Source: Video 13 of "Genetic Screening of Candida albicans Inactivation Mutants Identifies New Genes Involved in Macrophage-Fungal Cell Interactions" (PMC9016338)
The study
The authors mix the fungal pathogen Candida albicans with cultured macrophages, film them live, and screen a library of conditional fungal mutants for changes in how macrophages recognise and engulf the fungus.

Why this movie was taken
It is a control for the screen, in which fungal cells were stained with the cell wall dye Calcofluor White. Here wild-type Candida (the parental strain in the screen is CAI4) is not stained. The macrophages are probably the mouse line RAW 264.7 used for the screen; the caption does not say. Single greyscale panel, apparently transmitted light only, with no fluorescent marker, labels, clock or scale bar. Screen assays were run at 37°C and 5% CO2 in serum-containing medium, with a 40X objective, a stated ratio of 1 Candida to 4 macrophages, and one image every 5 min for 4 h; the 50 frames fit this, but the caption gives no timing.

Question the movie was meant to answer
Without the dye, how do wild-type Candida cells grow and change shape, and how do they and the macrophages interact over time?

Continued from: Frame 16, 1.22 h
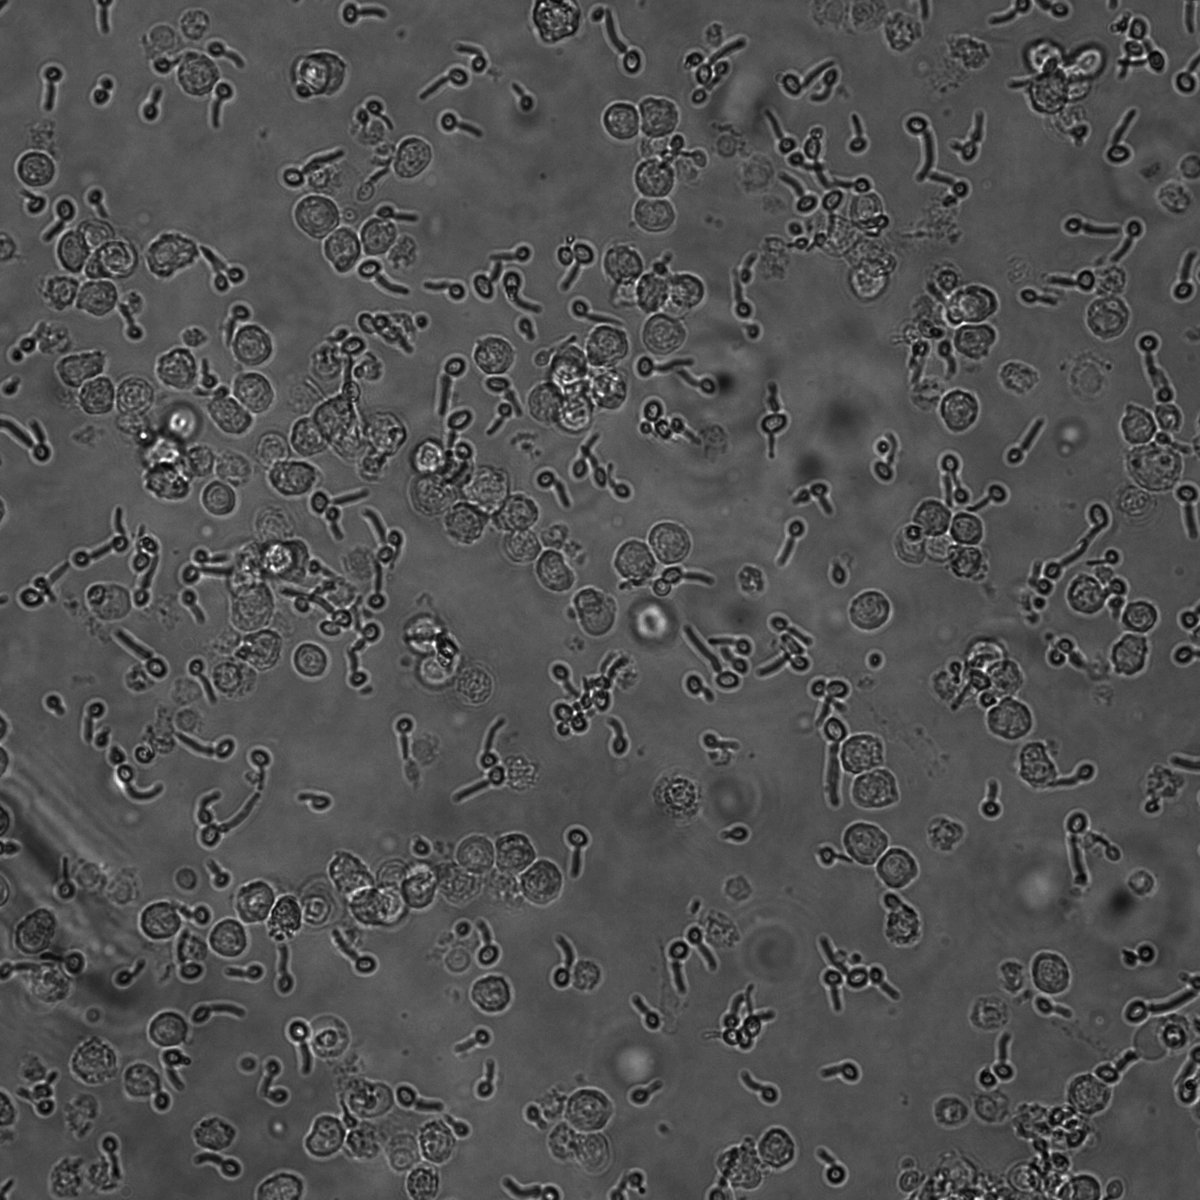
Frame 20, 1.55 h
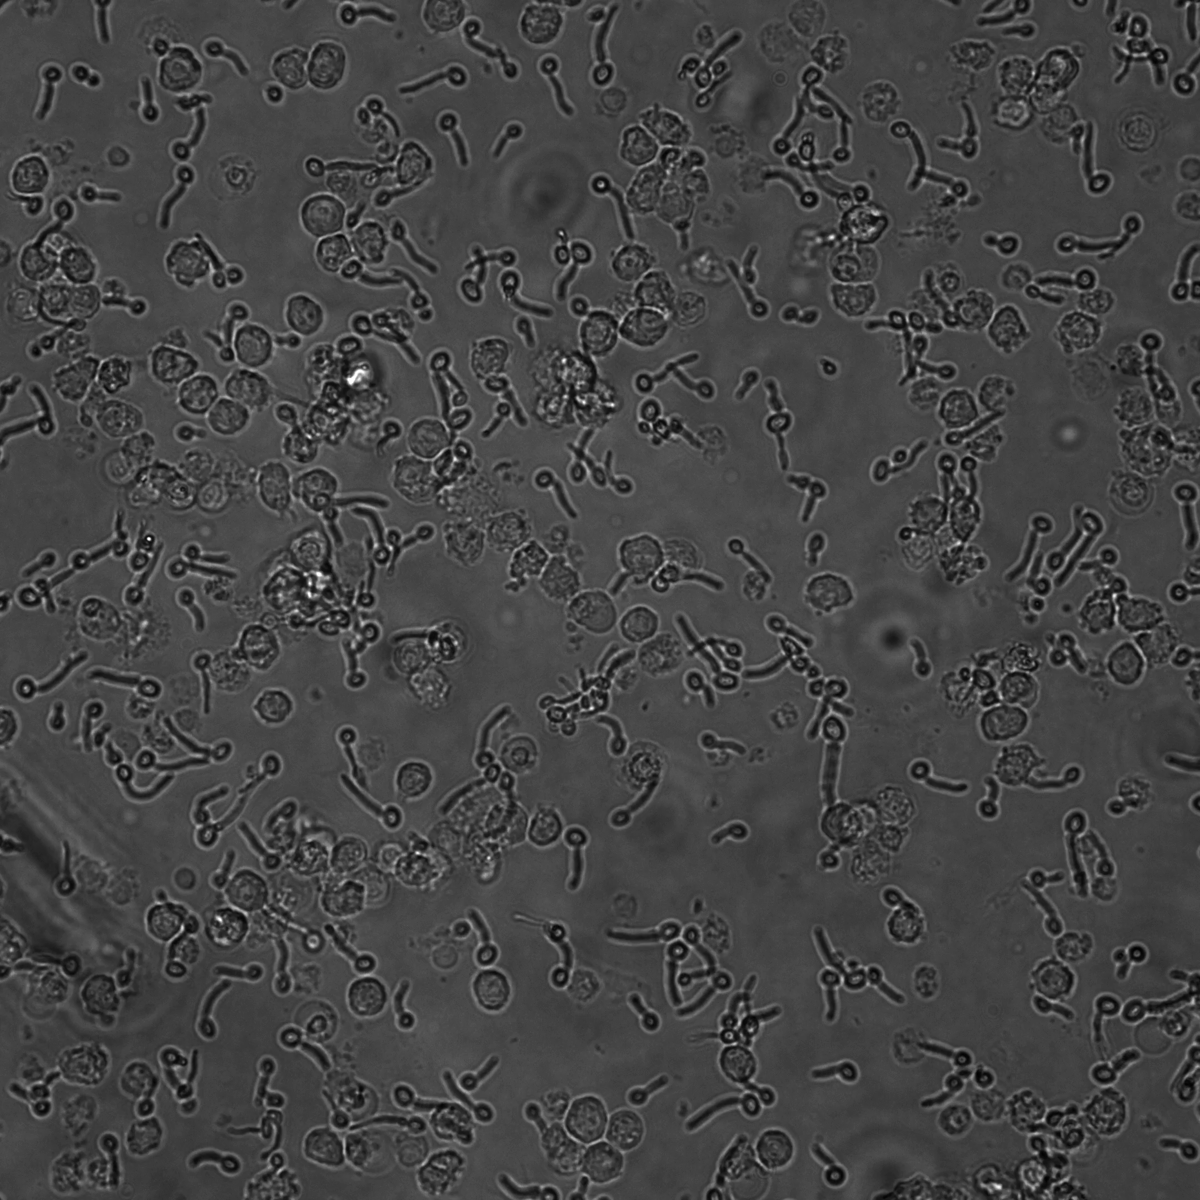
The macrophages are engaging filaments in clusters, while *Candida* keeps extending steadily. Free yeasts whose tubes touch no host cell lengthen them by roughly a third, so growth continues independently of contact. Near the top, a macrophage chain regroups around a budded yeast and one cell tapers to a point. The two macrophages beside the thickest tube have shifted, and by 1.47 h one overlaps its tip and stays there. Many macrophages also turn rough-edged or angular. Actin-driven adhesion and ruffling probably contribute, but drift still delivers partners: a loose germinated yeast arrives and its tube then meets a granular macrophage. None of this proves engulfment.

One macrophage in the central chain, near a fungal cluster, loses its sharp outline by 1.31 h and remains a faint, speckled patch. Its neighbours in the chain stay sharp, so lysis or flattening is likelier than a focal change.

Both earlier capture candidates turn out to be overlap. At the upper left the yeast is free again by 1.31 h, beside two smooth macrophages. In the pair right of the central-left clusters, which is back in focus by 1.39 h, the yeast and its tube lie along the macrophages' margins rather than inside.

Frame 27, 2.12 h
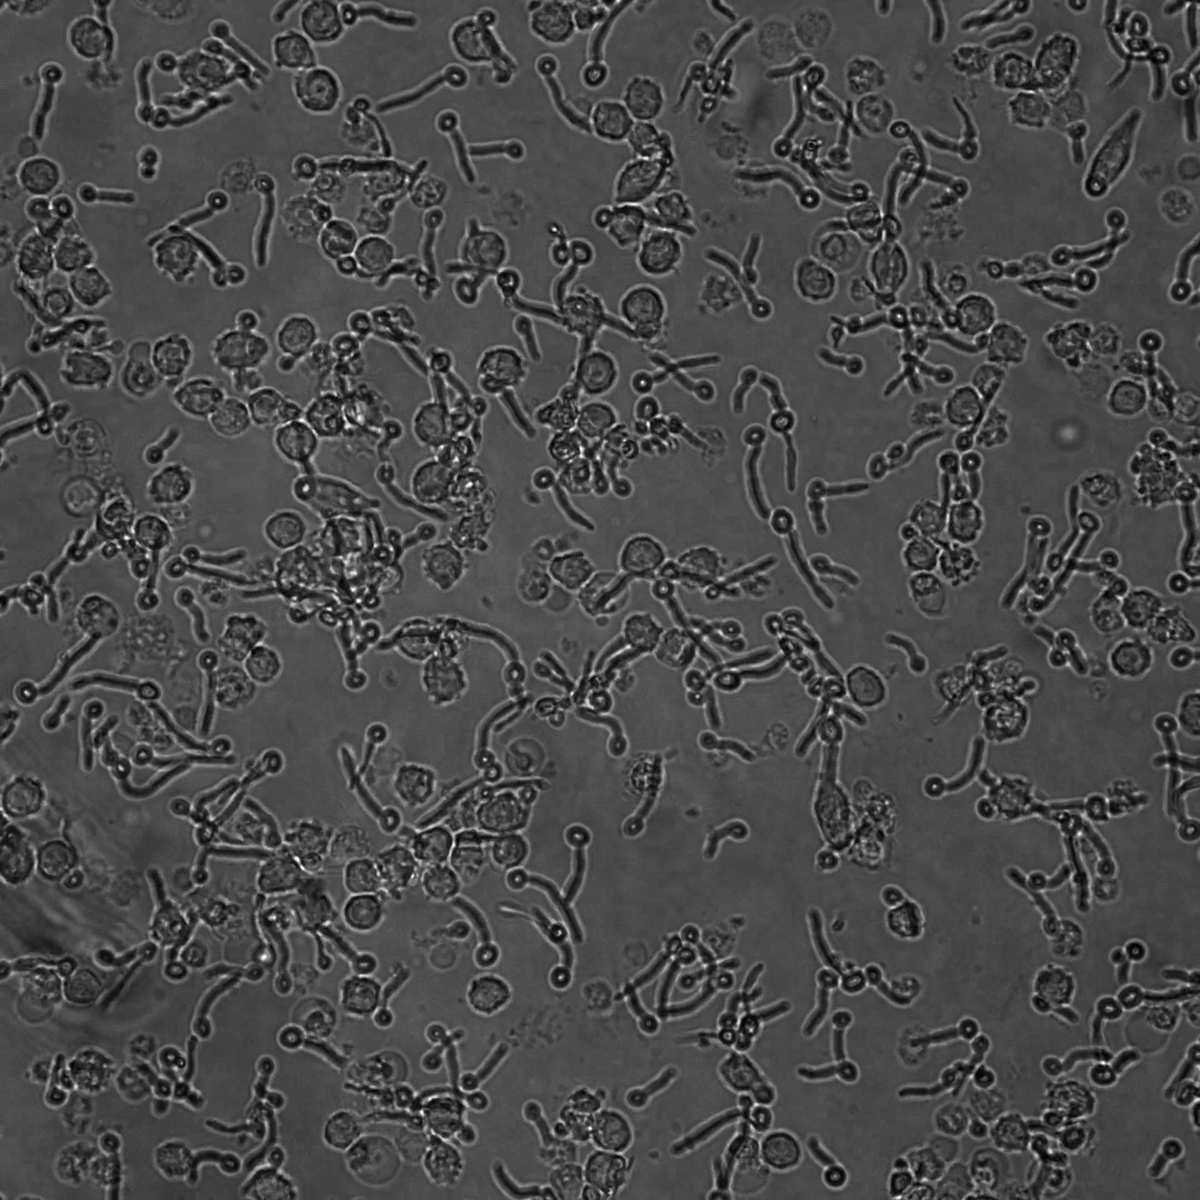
Macrophages have moved from touching filaments to wrapping along them. The clearest case is near the upper right: at 1.88 h a round macrophage overlaps a germinated yeast's mother cell with the tube projecting free, and by 2.12 h it has advanced along the tube to the tip as a spindle. The cell that overlapped the thick tube's tip stretches lengthwise by 1.96 h, with the mother yeast still outside, which supports partial engulfment. In the central-left aggregate, a round macrophage becomes a spindle by 1.80 h, a yeast at its end. Actin-driven membrane is probably advancing along the fungal wall, but without a membrane marker I cannot tell closed phagosomes from cells lying over filaments.

*Candida* is not visibly halted: many tubes lengthen further, so extension itself now makes contacts alongside drift. One tube left of centre reaches the stationary macrophage that held ovals.

Some host cells look damaged. That macrophage had turned pale and smooth before the tube touched it, and one right of centre pushes out two large clear blebs by 1.88 h. Membrane failure with swelling would fit, though no death marker reports it. The speckled patch nearby stays put and fades, suggesting a dead cell's remnant.

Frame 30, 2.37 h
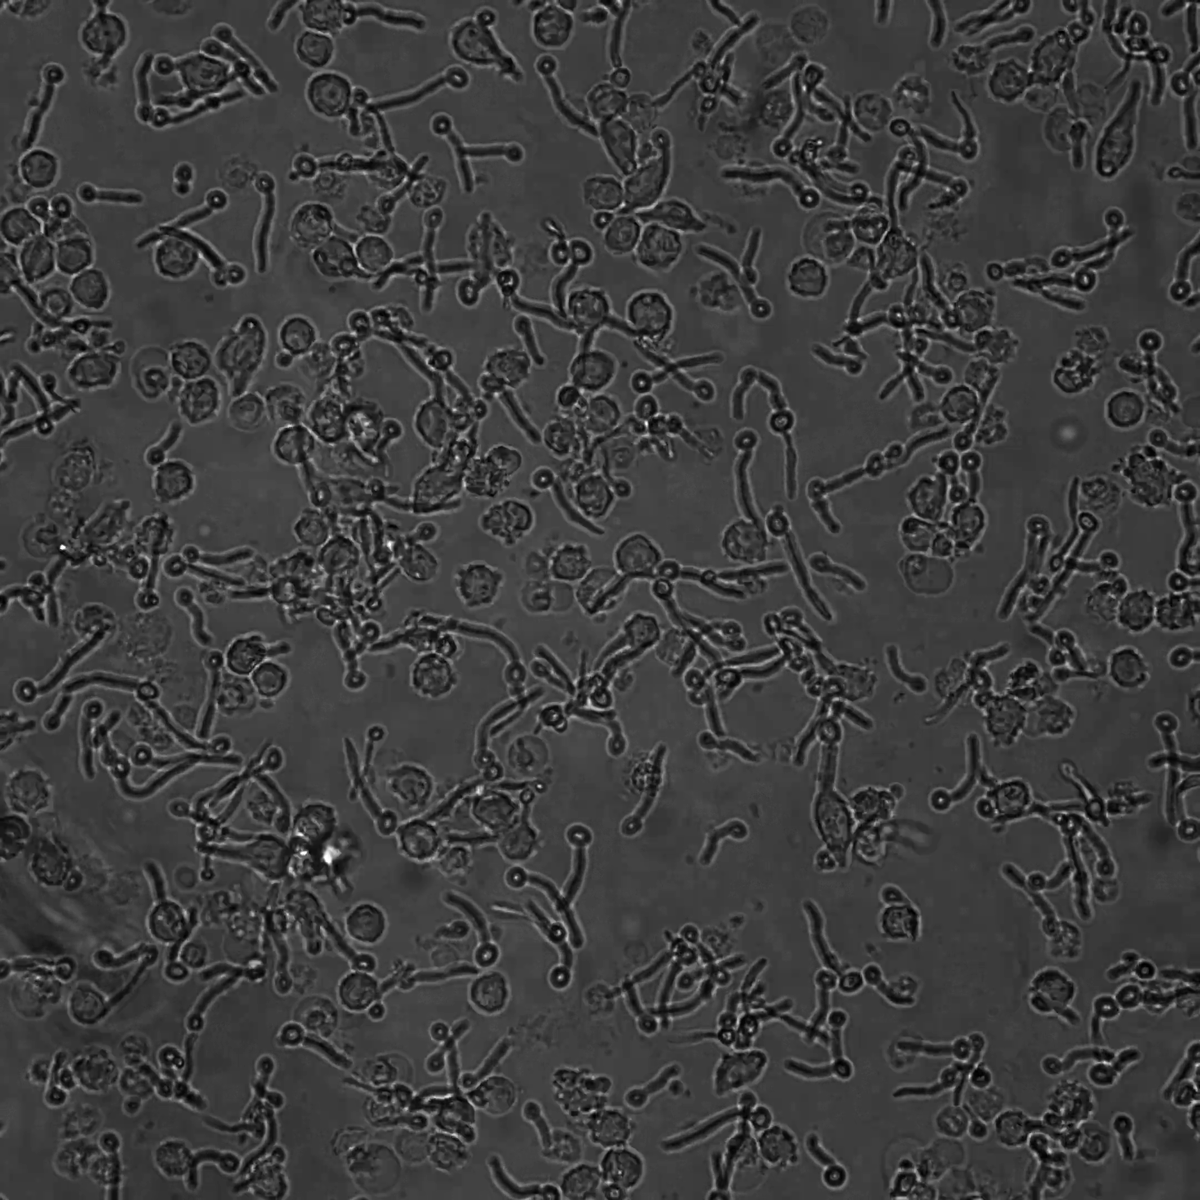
The macrophages are now reshaping along filaments and probably pulling on them. In the central-left aggregate, a germinated yeast swings until its tube lies along a macrophage that changes from round to angular by 2.20 h and stays so, while the spindle noted earlier borders its mother end. Actin-driven adhesion and contraction would fit, though aggregate movement could also rotate it. At the top, several round macrophages become tapered, and another, left of the central aggregate, stretches toward the yeast it touched. The upper-right spindle still covers its tube, so that spreading is not a brief flicker.

One macrophage right of centre leaves its tangle and moves stepwise to a yeast, while nearby fungi barely shift. Crawling now explains that contact better than drift.

Free tubes lengthen only slightly over this short interval, but at nearly their earlier pace, about one mother-cell width every 40 to 50 minutes. The thick-tube macrophage keeps its shape without visible further advance. The blebbing macrophage right of centre balloons into a pale, thin-walled sphere by 2.37 h, its dense contents pushed to one side. Loss of volume control in a dying cell is the likeliest cause, though no marker proves death, and no filament visibly pierces it.

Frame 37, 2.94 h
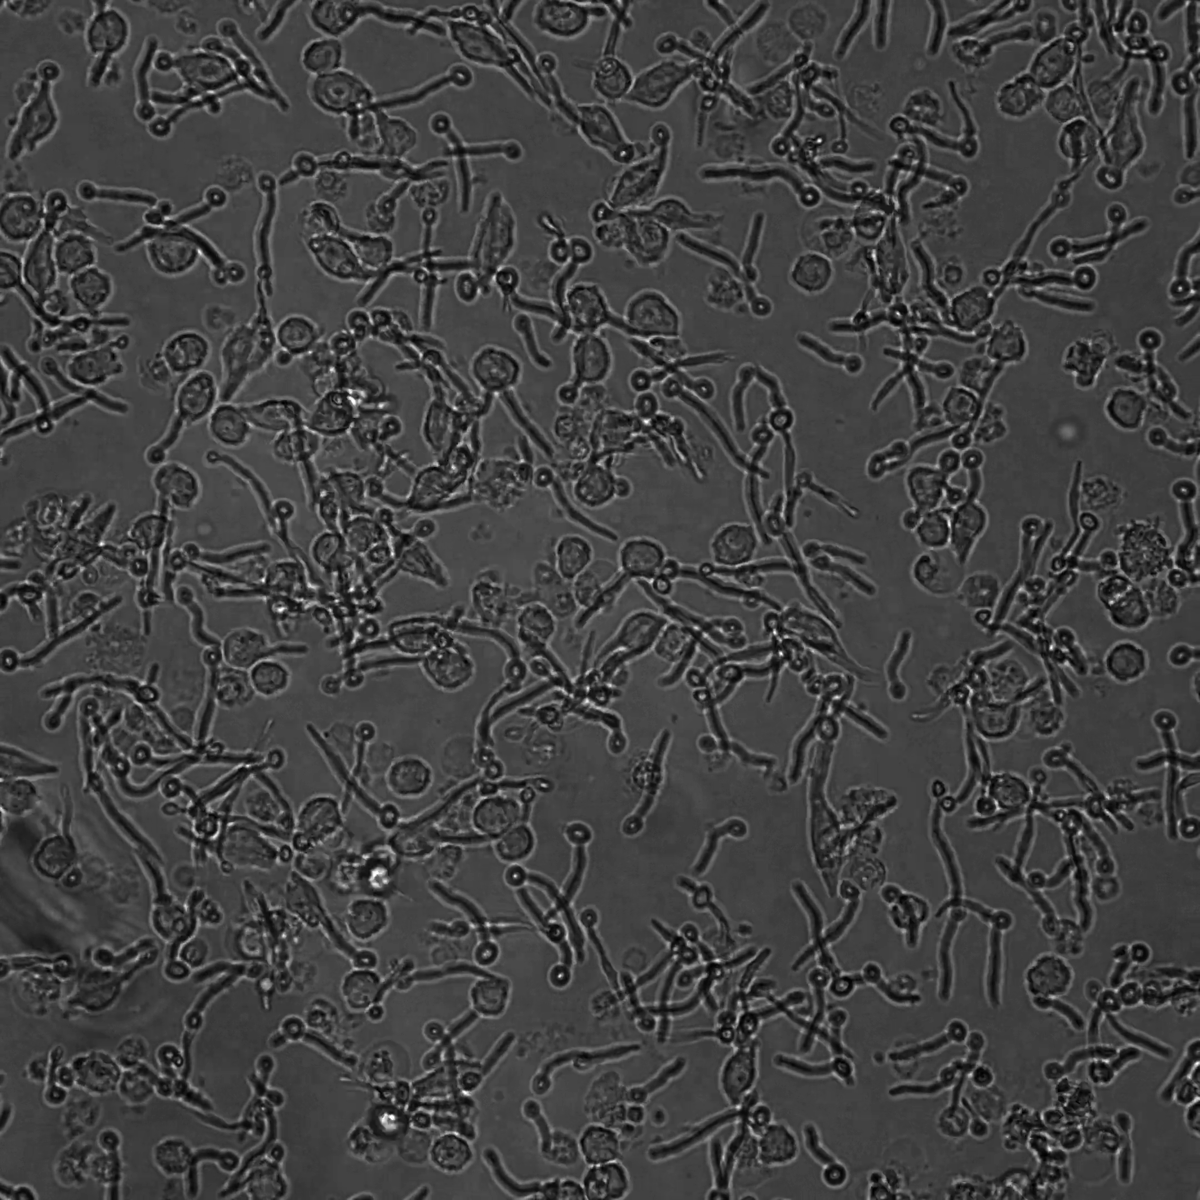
Macrophages are elongating along filaments across the field, and more of them hold the shape, as expected if engulfment stalls partway along a target too long to enclose quickly. The clearest case is at the upper left: a round macrophage at a tube's tip becomes a spindle by 2.78 h, lying along most of the tube and leaving the mother yeast outside. Another, left of the central aggregate, tapers onto a tube tip by 2.61 h and stays there. The thick-tube macrophage stretches again into a long, pointed form, so its pause was temporary. Actin is probably pushing membrane along the wall, but overlap could still mimic uptake.

*Candida* keeps extending: free tubes lengthen modestly, and one reaches an elongated macrophage. Several long filaments appear too abruptly for tip growth, so drift or swinging also enlarges the tangles. A macrophage in the aggregate stays pointed from 2.61 h.

The pale macrophage left of centre shrinks to a speckled remnant, and by 2.69 h the tube that had met it runs across it and out beyond. It was already fading before contact, so the hypha crosses a failing cell rather than demonstrably killing it. The ballooned cell right of centre stays swollen. I see no healthy macrophage pierced.

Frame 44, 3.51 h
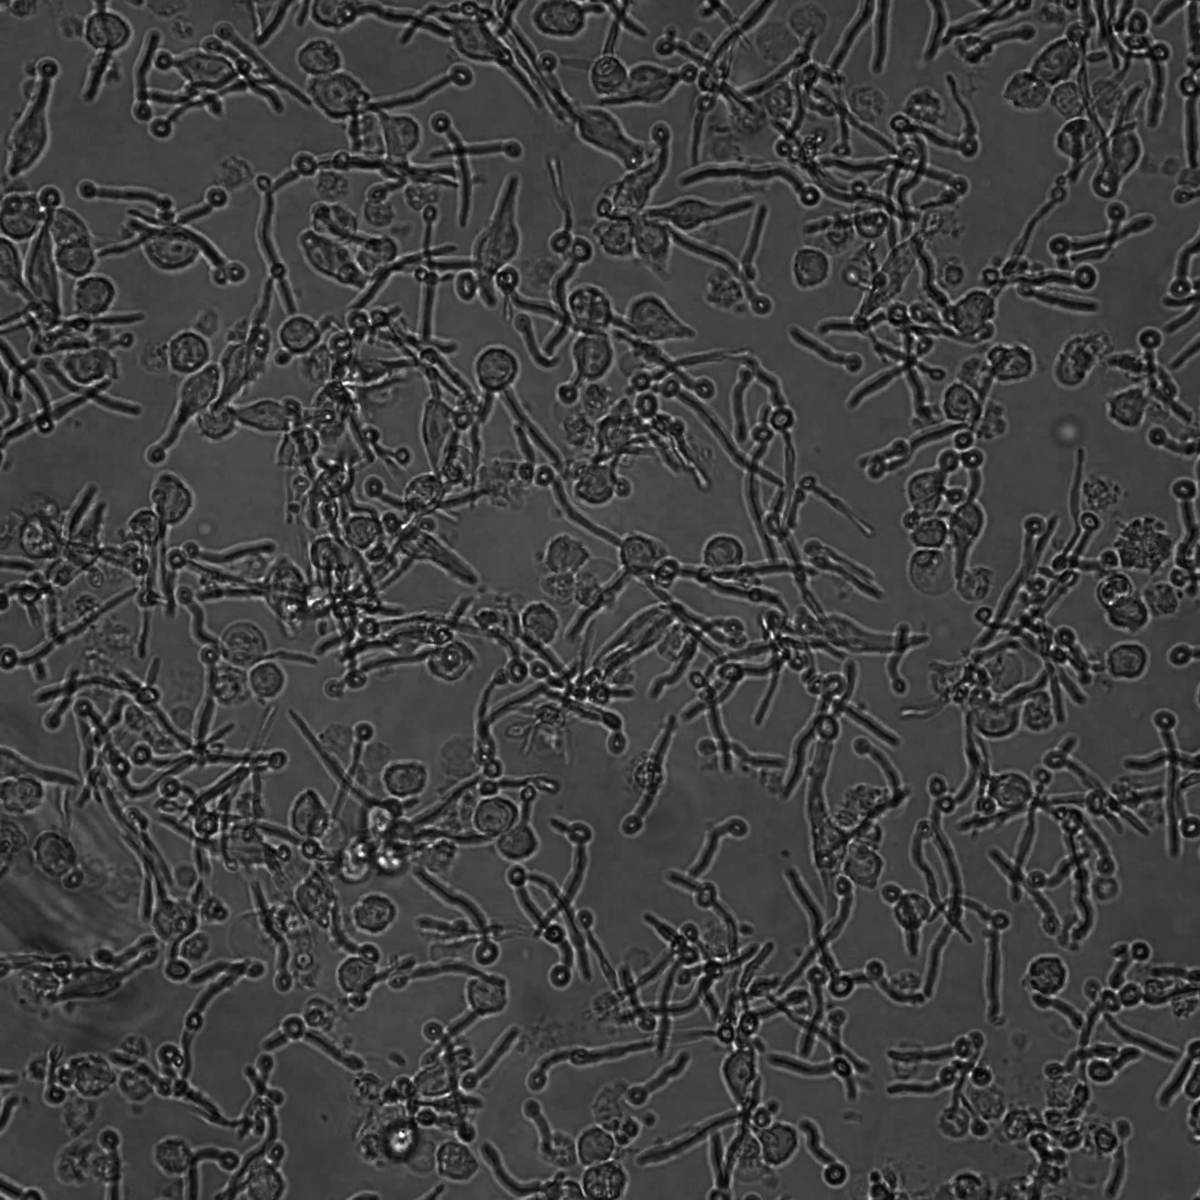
Filament growth and macrophage stretching now seem coupled in places, as if fungi caught inside host cells keep extending. The pointed macrophage in the central-left aggregate draws out further by 3.27 h and stays long, with filament-like lines along its axis. Hyphal tips could be pushing the membrane from within, or actin could be advancing it along an outside filament; these frames cannot separate the two. The upper-left spindle also lengthens and smooths along its tube, its mother yeast still outside.

The upper-right spindle goes the other way: by 3.18 h its body has drawn back from the tube's tip and bulges along one side, so long coverage need not end in enclosure. Near the centre, round macrophages become teardrop- or pear-shaped, and so does one left of the aggregate. One below the aggregate tapers, then largely rounds up, so protrusion remains reversible.

A loose germinated yeast beside the aggregate leaves open space by 3.02 h, apparently swinging into the tangle; pulling by macrophages would fit, but so would drift. Free tubes mostly lengthen modestly, and some mothers extend a second tube, so polarised growth continues. I see no clear bursting of a host cell.

